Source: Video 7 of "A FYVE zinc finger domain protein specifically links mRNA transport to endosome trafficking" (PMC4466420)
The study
The authors work with hyphae of the corn smut fungus Ustilago maydis (laboratory strain AB33, switched from yeast-like to hyphal growth by changing the nitrogen source). They study Upa1, a protein with a PAM2 motif (a short peptide motif that binds MLLE domains, such as that of the poly(A)-binding protein), ankyrin repeats, a FYVE domain (lipid-binding) and a RING domain, and ask what each part does.

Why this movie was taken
It belongs to a set of truncated or mutated Upa1 versions filmed to map which part determines where the protein is found in the cell. This strain, AB33upa1ΔN1-Gfp, makes Upa1 lacking its first 143 amino acids, including the PAM2 motif, fused at its C-terminus to Gfp. Single panel, one hypha, one fluorescence channel; contrast appears inverted, so Gfp signal is dark on a light background. 200 ms exposure, 150 frames, clock in seconds from 0 to 29.8 s, played at 5 frames/s (about real time). Scale bar 10 µm.

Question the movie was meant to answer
How is this truncated Upa1 distributed in the hypha, and how does its signal behave over time?

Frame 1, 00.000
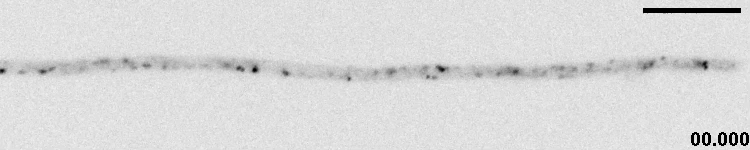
The hypha is a long, thin cell that depends on motors to distribute material along its length. In U. maydis, earlier work showed that early endosomes shuttle in both directions on microtubules, pulled by kinesin-3 and dynein. They carry mRNAs bound by Rrm4, together with the poly(A)-binding protein, and the mRNA transport supports polar growth. Upa1 is thought to help join this cargo to the endosome: FYVE domains generally bind the lipid PI3P on endosomal membranes, while PAM2 can bind the poly(A)-binding protein. The truncated protein here has lost PAM2 but keeps its FYVE domain, so the test is whether it still reaches endosomes and rides on them, or instead spreads through the cytoplasm or stalls.

At time zero, Upa1ΔN1-Gfp is concentrated in many small puncta scattered along the roughly 75 µm of visible hypha, over a weaker diffuse signal that is probably unbound protein plus out-of-focus light. Puncta differ in intensity, and the close-up shows one strong, elongated spot beside fainter ones, possibly several endosomes close together or one moving during the exposure. The pattern suggests that membrane recruitment survives without PAM2, but a single frame cannot identify the puncta as endosomes or show whether they move.

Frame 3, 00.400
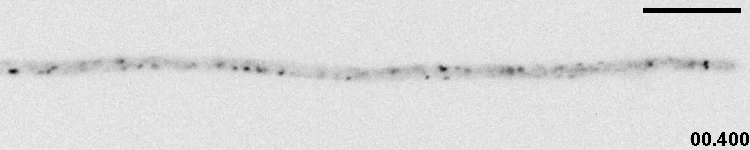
Upa1ΔN1-Gfp is riding on moving carriers in both directions, so losing PAM2 has not kept it off motor-driven transport. At the hyphal edge furthest from the visible end, a strong punctum advances toward that end by about 1.1 µm in 0.4 s, in two similar steps. That is roughly 2.7 µm/s, far too fast and directed for diffusion of a vesicle. A fainter punctum approaches it from the opposite direction and can no longer be told apart from it, either because they pass on neighbouring tracks or because they meet. Nearby, a pair draws together and then spreads into several weaker spots, supporting the earlier idea of several carriers close together.

Other puncta, including the strong one near the hyphal end, hardly move and may be paused. Such opposing, rapid runs fit the kinesin-3 and dynein shuttling known for early endosomes, although no endosome marker or motor is imaged here.

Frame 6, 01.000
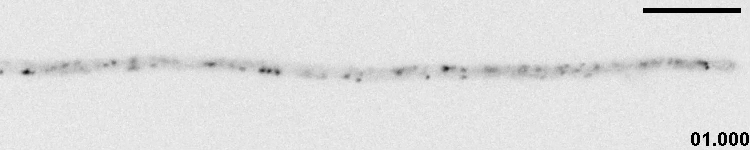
Carriers bearing Upa1ΔN1-Gfp keep running in both directions, so transport without PAM2 is sustained. The strong punctum far from the visible hyphal end advances about 1.4 µm toward that end in 0.6 s, at roughly 2.3 µm/s, consistent with continued motor-driven travel. A fainter punctum comes the other way and overlaps it around 0.8 s, briefly lengthening the signal. They could be passing on neighbouring microtubules or touching, and the frames cannot separate these.

Further along, several puncta run toward the visible end and bunch behind one that barely moves, shrinking the group from nearly 5 µm to under 2 µm. The puncta remain distinct, so this is crowding rather than visible fusion, perhaps a temporary queue on a shared track. Just behind, another punctum leaves in the opposite direction at about 1.7 µm/s.

Near mid-hypha, a faint punctum runs past a strong one that stays almost in place, and another near the visible end also stays put. Moving and paused carriers therefore coexist, suggesting that engagement with motors or tracks varies from carrier to carrier.

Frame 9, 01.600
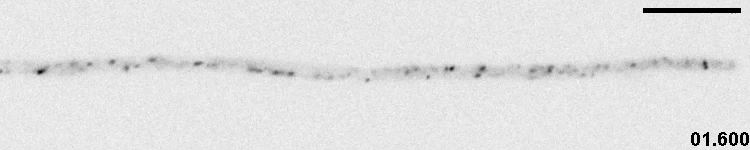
The crowd of carriers behind the stalled one breaks up: after staying compact for about 0.2 s, its puncta spread over more than 4 µm, some toward the visible hyphal end and others away from it. This supports a brief queue or chance overlap on neighbouring tracks and argues against wholesale fusion, though individual identities are hard to follow here.

Elsewhere, Upa1ΔN1-Gfp carriers keep a steady pace. The strong punctum far from the visible end covers another 1.5 µm toward it (about 2.5 µm/s), now over at least 1.6 s without reversal. A fainter one ahead of it runs the opposite way at a similar speed. Such sustained runs imply that loss of PAM2 does not prevent stable association with moving carriers.

Past mid-hypha, one punctum runs toward the visible end and draws level with another, the two lying side by side across the hypha, as expected if carriers use separate tracks. One nearby and a pair near the visible end hardly move, so pausing is carrier-specific.

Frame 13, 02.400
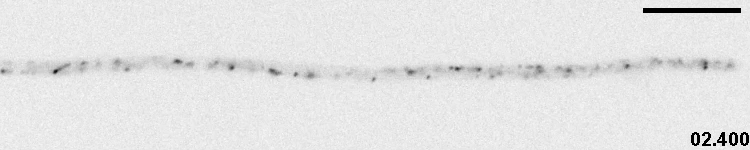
Upa1ΔN1-Gfp-bearing carriers can separate after a close encounter, supporting transport on separate tracks. Just past mid-hypha, one of the two carriers lying side by side runs about 1.4 µm toward the visible hyphal end in 0.8 s, while its neighbour barely moves.

The strong punctum far from that end covers about 1.5 µm toward it (roughly 1.9 µm/s) and by 2.4 s appears to stretch ahead into a thin streak nearly 2 µm long. A fainter carrier has meanwhile been closing on it along the opposite side of the hypha at about 2.9 µm/s, and it reaches the far end of the streak at 2.4 s. Overlap of oncoming carriers on an oblique line therefore explains the streak better than a membrane tubule drawn out by a motor, although one frame cannot exclude a tubule.

Elsewhere, a punctum runs toward the visible end at about 3 µm/s and another away from it at about 2.2 µm/s. Remnants of the former crowd briefly coincide as one intense spot at 2.2 s, then elongate again, consistent with overlap rather than lasting fusion. The pair near the visible end remains paused.

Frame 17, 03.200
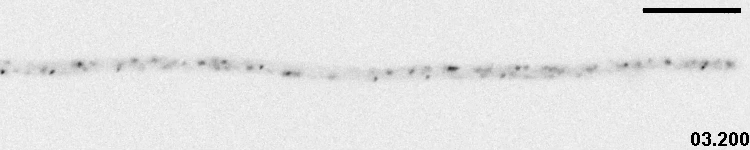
Carriers bearing Upa1ΔN1-Gfp switch between running, pausing and reversing, and the streak seen at 2.4 s resolves into separate carriers. The fainter oncoming carrier comes out behind the strong punctum by 2.8 s, still on the opposite side of the hypha, and continues away from the visible end at about 2.7 µm/s. Another faint one continues ahead toward that end at about 2 µm/s. The streak was therefore carriers overlapping as they passed, not a tubule.

The strong punctum itself, until now a steady runner, stalls between 2.4 and 2.8 s, then backs up by about 0.5 µm. In U. maydis, such turns are thought to come from binding dynein, usually after a pause, or from hopping between oppositely oriented microtubules (PMC4148197). The stall here would fit dynein binding, though no motor is visible.

Between there and mid-hypha, an elongated spot resolves into separate carriers. The strongest moves about 0.7 µm away from the visible end in 0.2 s, then slows almost to a halt, while a fainter one emerges beyond it and continues. Faint puncta head the other way and converge with two approaching carriers, forming a spot nearly 2 µm long by 3.2 s.

Several puncta, including those near the visible end, stay paused. Losing PAM2 therefore leaves Upa1 on carriers with varied, bidirectional movement.

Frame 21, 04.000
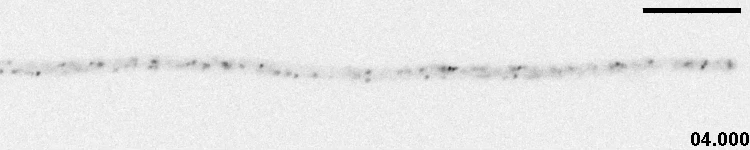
Carriers bearing Upa1ΔN1-Gfp can pass each other head-on, now resolved well enough to support separate tracks over the repeated meetings noted earlier. Between the distant edge and mid-hypha, two puncta approach, slip past one another between 3.6 and 3.8 s on opposite sides of the hypha, and continue without a visible halt: one toward the visible end at about 2.2 µm/s, the other away at about 3 µm/s. The latter then overlaps a second oncoming carrier at 4.0 s, so that encounter is unresolved.

The elongated spot formed by 3.2 s disperses into several puncta, its strongest member moving 1.1 µm away from the visible end. Nearer the distant edge, a strong spot separates into puncta travelling in opposite directions at over 2 µm/s. Two puncta had run into this spot from opposite sides just before, so it is probably another crossing and need not involve fission.

Strong puncta past mid-hypha and near the visible end stay paused while others run. Transport without PAM2 therefore continues, with no sign of Upa1 dispersing into the cytoplasm.

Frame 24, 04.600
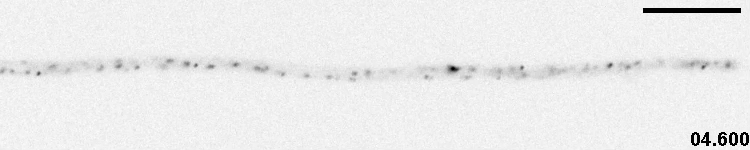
Upa1ΔN1-Gfp carriers can bunch together as well as pass. The strong, paused group past mid-hypha, still an elongated cluster at 4.2 s, draws into one compact, much more intense spot by 4.6 s. Early endosomes can fuse with one another in other cells, but closely stacked carriers would look the same, and earlier merged spots here came apart again.

At mid-hypha, two puncta lying side by side move together away from the visible end, covering about 1.4 µm at roughly 2.3 µm/s. They could be using parallel tracks or be physically linked.

Nearer the distant edge, a carrier runs toward the visible end at about 2.6 µm/s, while another heads the other way at a similar speed. Between them, a small sharp punctum stays put from 4.4 to 4.6 s as its stronger neighbour slowly backs away from the visible end. Such differences between close neighbours point to control of movement on each carrier, and Upa1 without PAM2 stays on fast and paused carriers alike.

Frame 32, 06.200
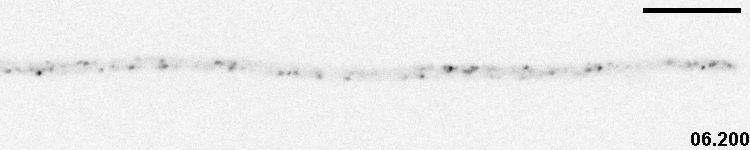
Upa1ΔN1-Gfp carriers loosen from a dense cluster, weakening the case for fusion at 4.6 s. The intense spot past mid-hypha has already lengthened by 4.8 s and, by 6.2 s, resolves into at least three puncta over about 2.7 µm. Tight stacking of separate carriers is the simpler reading, though fusion and later fission cannot be excluded.

Between the distant edge and mid-hypha, one carrier runs away from the visible end at nearly 3 µm/s, meets an oncoming one at about 5.2 s, and separates from it by 5.4 s. The other continues at a similar speed, another crossing without a visible halt. Close by, an arriving carrier instead stops beside a paused one at 5.6 s. The pair stays together, drifting about 0.5 µm back toward the distant edge by 6.2 s, probably through tethering or a shared obstacle.

A strong punctum near the distant edge stays put throughout. Meetings thus end in passing or pausing, with Upa1 retained on carriers either way.

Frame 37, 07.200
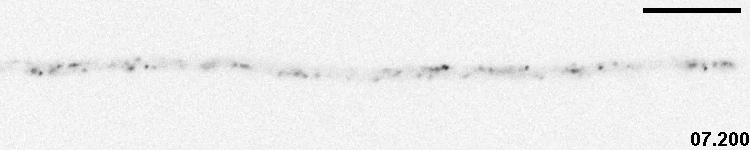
Carriers bearing Upa1ΔN1-Gfp exchange places in the crowd past mid-hypha. A carrier beside the strong spot drifts into it between 6.4 and 6.8 s, making the spot compact and intense again, while fainter signal separates on its far side. The strong spot itself creeps only about 0.5 µm away from the visible end. Members thus seem to come and go individually, which favours temporary crowding over a stable fused organelle, though fusion of the joining carrier remains possible.

At mid-hypha, a faint punctum runs about 3 µm toward the visible end in 1 s without stopping. Nearer the distant edge, a stronger one moves the other way by about 1.6 µm, slowing toward the end of its run. Past the cluster, a faint carrier slips by a paused punctum along the opposite side of the hypha, so its neighbour's pause does not block it. Probably the pause reflects the carrier's own motors or tethering, rather than a general barrier to transport.

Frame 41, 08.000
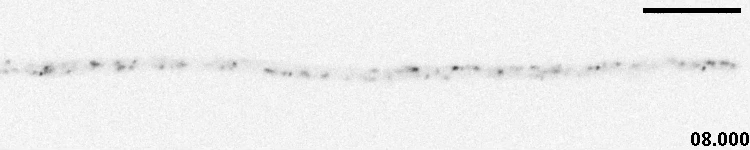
The crowd past mid-hypha splits, and its two main Upa1ΔN1-Gfp carriers depart in opposite directions. The strong spot starts slowly toward the visible end, then speeds up to about 1.7 µm/s. The elongated signal beside it tightens into a compact punctum and runs the other way at a steady 2.8 µm/s or so. They end about 4 µm apart, each still bright, with no visible strand between them. Separate carriers letting go of a shared pause fits best, though fission of one organelle cannot be excluded.

The opposite runs need not mean different motors. In U. maydis most endosomes travel on bundles of oppositely oriented microtubules, so kinesin-3 can pull either way, with dynein as the opposing motor (PMC4148197). The strong spot's turn from its earlier creep away from the visible end, if it is the same carrier, could be a change of motor or a hop to another microtubule.

Between the distant edge and mid-hypha, two carriers run toward the visible end at about 2.7 and 3 µm/s. Others near the visible end stay paused. Upa1 without PAM2 thus stays on carriers as they leave a pause.

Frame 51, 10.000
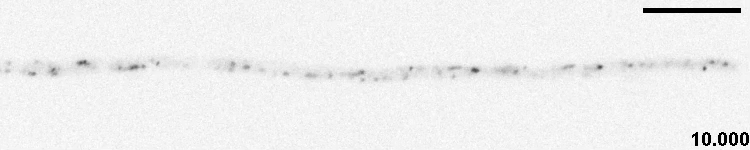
Upa1ΔN1-Gfp carriers gather briefly and then separate along opposite sides of the hypha, again favouring passage on separate tracks over fusion. Between the former crowd and the visible end, puncta converge into a two-row cluster at 8.4 s. By 9.4 s its two main members are nearly 4 µm apart. The one departing away from the visible end covers about 1.1 µm between 9.0 and 9.4 s, then slows and probably stalls, blurring into fainter signal. The other keeps going toward the end at about 2 µm/s, covering nearly 3 µm by 10.0 s.

Nearer that end, a strong carrier turns round: it moves about 1.3 µm toward the end until 9.2 s, stalls briefly, then backs up about 1.1 µm by 10.0 s. The strong carrier that left the earlier crowd nearly pauses around 8.4 to 9.4 s, then probably resumes toward the visible end at about 2 µm/s. A small punctum near that end stays put throughout, while its neighbours gather into one intense spot by 9.2 s and separate again by 10.0 s, so overlap explains the brightening. Upa1 without PAM2 therefore remains on carriers through stops, restarts and reversal, consistent with changing motor engagement.

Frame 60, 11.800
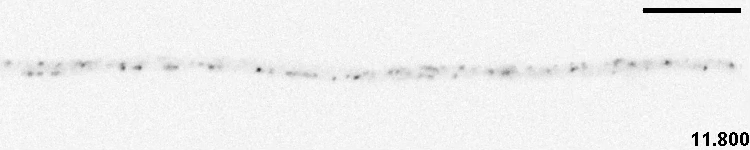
A travelling Upa1ΔN1-Gfp group moves in fits and starts and repeatedly changes shape, suggesting several carriers that share a direction without being firmly joined. The strong spot that had resumed its run toward the visible end covers about 3 µm in 1.8 s, averaging 1.7 µm/s but nearly halting between 10.6 and 10.8 s. It lengthens, becomes compact at 10.6 s, then lengthens again. Behind it, a fainter punctum visible by 11.2 s runs the other way at about 2.3 µm/s; it may have left the group or merely crossed it.

That punctum passes over a small one on the opposite side of the hypha, which stays within about 0.2 µm of its place throughout, so this pause is probably local to that carrier or its tether. Nearer the distant edge, puncta gather into an intense spot at 10.4 to 10.6 s. By 11.2 s separate puncta replace it, two staying about 1.5 µm apart, again favouring transient overlap over lasting fusion.

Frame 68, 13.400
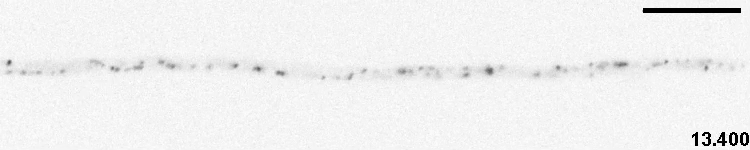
The travelling Upa1ΔN1-Gfp group between the former crowd and the visible end reverses together. It nearly stalls until about 12.4 s, then backs away from that end by about 1.6 µm in 1 s, becoming more compact and intense by 13.2 to 13.4 s. This moderates the suggestion that its members are not firmly joined: they could be tethered or share a track, probably with dynein and kinesin-3 activity shifting between them. A fainter punctum seen close by at 12.8 s may have joined it, and stacking or fusion would look alike.

Beside the group, another carrier moves away from the visible end at about 1.5 µm/s. A further carrier running the same way crosses an oncoming one between 12.6 and 12.8 s, on opposite sides of the hypha. The oncoming carrier continues at about 2.4 µm/s without halting, supporting separate tracks. The small punctum near the visible end remains paused, so Upa1 without PAM2 still marks running, reversing and stationary carriers.

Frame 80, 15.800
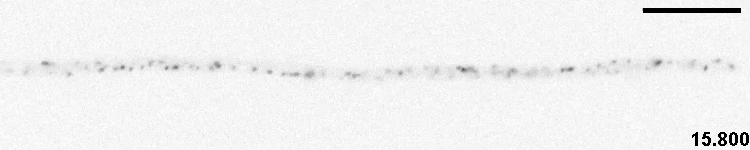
Two compact Upa1ΔN1-Gfp groups toward the visible end come apart, and one of them releases a long runner. The group nearest that end is compact at 13.8 s. Its strongest carrier then runs away from the end for nearly 5 µm by 15.8 s, at about 2.4 µm/s without reversing, while a weaker one leaves toward the end at about 2 µm/s on the opposite side of the hypha. Separate carriers leaving a shared pause fits this better than one fused organelle.

The other group, between there and the former crowd, lengthens by 13.8 s while still drifting away from the visible end at only about 0.9 µm/s, and by 15.0 s includes two clear puncta about 0.9 µm apart. This weakens the fusion alternative raised at 13.4 s, though fission of one organelle remains possible. A strong punctum on the far side of the group moves up to it and becomes part of a new elongated signal by 15.4 s, suggesting that neighbours are exchanged, although individual identities are uncertain. Beside the group, a carrier probably runs toward the visible end at nearly 3 µm/s between 14.6 and 15.0 s.

The small punctum near the end remains paused. Clustering therefore appears reversible without PAM2, and Upa1 stays punctate as groups dissolve.

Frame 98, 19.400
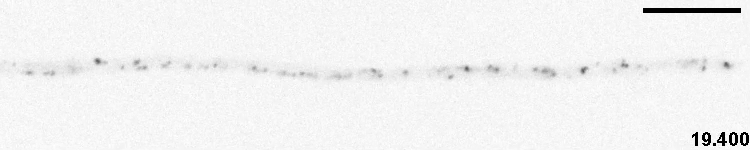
A Upa1ΔN1-Gfp carrier between the distant edge and mid-hypha sustains one of the longest runs seen so far. From 16.2 to 19.4 s, the strong punctum covers about 7 µm away from the visible end, averaging roughly 2.2 µm/s, slowing somewhat between about 17.4 and 18.0 s but never reversing. It shifts to the opposite side of the hypha late in the run, as if its track crosses obliquely or it changes track. A fainter carrier probably travels the other way at about 2.6 µm/s, crossing it between 18.2 and 18.8 s with neither visibly halting, though identities are less certain in this crowded stretch.

Along its path, a small punctum holds its place from about 16.4 to 19.4 s and stays there after the runner has gone over it, so it neither blocks the runner nor is carried along. Past mid-hypha, a strong punctum shifts by under 1 µm from 17.0 to 19.4 s, and the small one near the visible end remains paused throughout, probably tethered or without net motor pull. Without PAM2, Upa1 thus stays on a carrier through micrometres of continuous transport, consistent with stable membrane binding, perhaps through FYVE.

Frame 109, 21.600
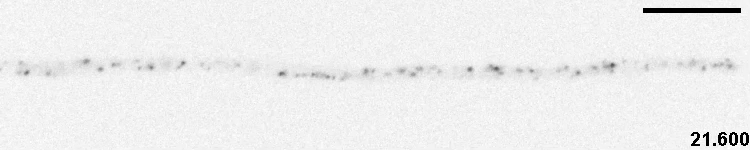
Upa1ΔN1-Gfp carriers again loosen from a tight group, and the sequence shows how crowds turn over. Between the former crowd and the visible end, a compact, intense spot lengthens to about 1 µm by 20.2 s, then trails out and resolves into separate puncta by 21.2 s. Loosely associated carriers again fit better than lasting fusion. Behind them, another carrier runs about 2.3 µm toward the visible end at roughly 1.6 µm/s, then almost stops after 20.8 s close to the loosening group, perhaps through tethering or a local obstacle. Ahead, a punctum paused until about 20.8 s probably starts moving away from the visible end and meets the spreading members, building a new intense spot by 21.6 s.

Near the distant edge, the long-running carrier advances another 1.2 µm or so, then halts from about 20.2 s onward. Its Upa1 signal remains punctate after stopping, so retention on the carrier evidently does not require continuous movement or PAM2.

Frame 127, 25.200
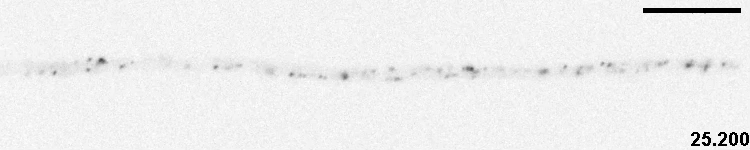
Upa1ΔN1-Gfp carriers from opposite directions gather into a new cluster, showing that crowds form as readily as they dissolve. Past mid-hypha, a strong spot leaves its looser neighbours and moves about 2 µm toward the visible end from 21.6 to 23.4 s, picking up speed to about 1.5 µm/s. Behind it, a second punctum creeps about 1 µm the same way and nearly stalls by 23.4 s. An elongated signal, probably including this punctum, then heads back at about 1 µm/s as another carrier approaches at nearly 2 µm/s. Their separation falls from over 3 µm at 24.0 s to a single intense, elongated spot at 25.2 s. Stacking or tethering is likelier than fusion, given earlier separations, but this pair has not yet come apart.

Near the distant edge, a group holds its place until 24.0 s, then tightens and moves about 1.5 µm toward the visible end, as if motor pull resumed. Without PAM2, Upa1 remains punctate throughout.

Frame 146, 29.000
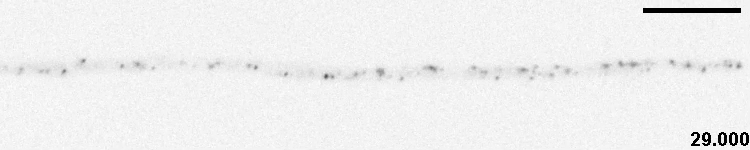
The cluster that had formed past mid-hypha comes apart, so its Upa1ΔN1-Gfp carriers were probably stacked or briefly tethered rather than permanently fused. By 25.8 s it has split into two main spots, and by 26.4 s separate puncta lie roughly 1 µm apart in a row, with others on the opposite side of the hypha.

From 27.2 s two small carriers on that opposite side probably run toward the visible end, at about 2.1 and 1.3 µm/s, each overtaking a stronger, slower one that is creeping or coming to rest. Carriers thus travel at different speeds even in the same direction, as expected from separate tracks and independent motor engagement.

Near the distant edge, the group also loosens, and one punctum probably backs away from the visible end at about 1.3 µm/s.

Upa1 remains punctate and mobile at 29.0 s. PAM2 is therefore dispensable for carrier association and shuttling here, and FYVE is the likely anchor, though this movie does not test it.

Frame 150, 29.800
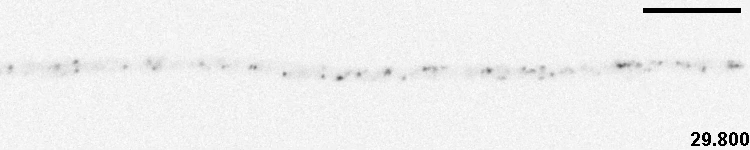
Upa1ΔN1-Gfp carriers are still shuttling both ways as the recording ends. Near the distant edge, two puncta approach and draw level on opposite sides of the hypha by 29.8 s, one moving toward the visible end at about 1.6 µm/s, the other away from it at about 0.9 µm/s. Earlier crossings suggest separate tracks, but this one is not completed.

Just before mid-hypha, a tight pair separates from about 0.5 to 1.7 µm, its stronger member moving toward the visible end at roughly 1 µm/s and the other creeping back, again favouring loose association over fusion. Nearer the visible end, several puncta bunch into an intense spot as another approaches from that end at about 1.6 µm/s. Some neighbours stay paused.

Over nearly 30 s, Upa1 lacking PAM2 thus stays on running and paused carriers. PAM2 probably serves cargo contact, such as binding poly(A)-binding protein, rather than membrane targeting, but neither mRNA cargo nor an endosome marker is visible here.

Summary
Upa1ΔN1-Gfp marks many small carriers that shuttle along the hypha, most likely early endosomes, which other work in U. maydis shows are moved on microtubules by kinesin-3 and dynein (PMC4148197). From 0 s the protein is concentrated in puncta above a weak diffuse signal. Within 0.4 s carriers are running in both directions, typically at 1.5 to 3 µm/s, while neighbours stay paused. Individual carriers also stall and reverse (2.4 to 3.2 s, about 9.2 s), and some run far without reversing, nearly 5 µm from 13.8 to 15.8 s and about 7 µm from 16.2 to 19.4 s. Oncoming carriers pass on opposite sides of the hypha without halting (3.6 to 3.8 s, 12.6 to 12.8 s), which suggests separate tracks. Carriers also gather into compact, intense clusters that later come apart, for example at 4.6 then 6.2 s and at 25.2 then 26.4 s. One group backs up together (12.4 to 13.4 s) before loosening by 15.0 s. At 29.8 s the protein is still punctate and the carriers still move both ways.

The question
The movie answers this clearly for distribution and behaviour. Upa1 lacking its first 143 residues is punctate along the whole visible hypha (0, 3.2, 8.0, 15.8 and 29.8 s), and its puncta shuttle in both directions, pause, reverse and restart (0.4 to 1.6 s, 3.2 s, 8.0 s, 16.2 to 19.4 s). The N-terminal region with PAM2 is therefore not required for association with moving carriers. In the study's companion movie of full-length Upa1-Gfp, the kymograph looks alike and moving traces have a similar median speed (about 2.0 against 2.1 µm/s here), but with one hypha each, subtle differences in binding or speed could be missed. The movie itself does not test what does the targeting. The companion movie of Upa1 lacking FYVE and RING shows an even signal with hardly any puncta, and Upa1 is described as attached through FYVE (PMC9249222), so FYVE is the likely anchor. No endosome marker identifies the carriers. Total signal falls by more than half, probably by bleaching, so bound and free fractions cannot be compared over time. mRNA cargo is not visible.

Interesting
1. Carriers form reversible clusters (4.6 to 6.2 s, 13.4 to 15.0 s, 25.2 to 26.4 s). This could be tethering, queuing on a shared track, or chance overlap. I am fairly sure that they come apart, but unsure of the cause. Two-colour tracking with labelled microtubules, and comparison with simulated independent carriers, would separate these.

2. A small punctum near the visible end stays within about 0.5 µm of its place for the whole recording (0 to 29.8 s) while others pass it. Its pause is probably local, from tethering or missing motors, though it may not be an endosome at all. I am fairly sure it is one object. Co-imaging with Rab5a, kinesin-3 and dynein would test this.

3. Strong carriers stall briefly before turning round (2.4 to 2.8 s, about 9.2 s). In U. maydis, turns are thought to come from dynein binding, usually after a pause, or from kinesin-3 hopping between oppositely oriented microtubules (PMC4148197). The stalls would fit dynein binding, but my confidence is low, since these are few events and no motor is seen. Imaging dynein together with the carriers and labelled microtubules could decide.

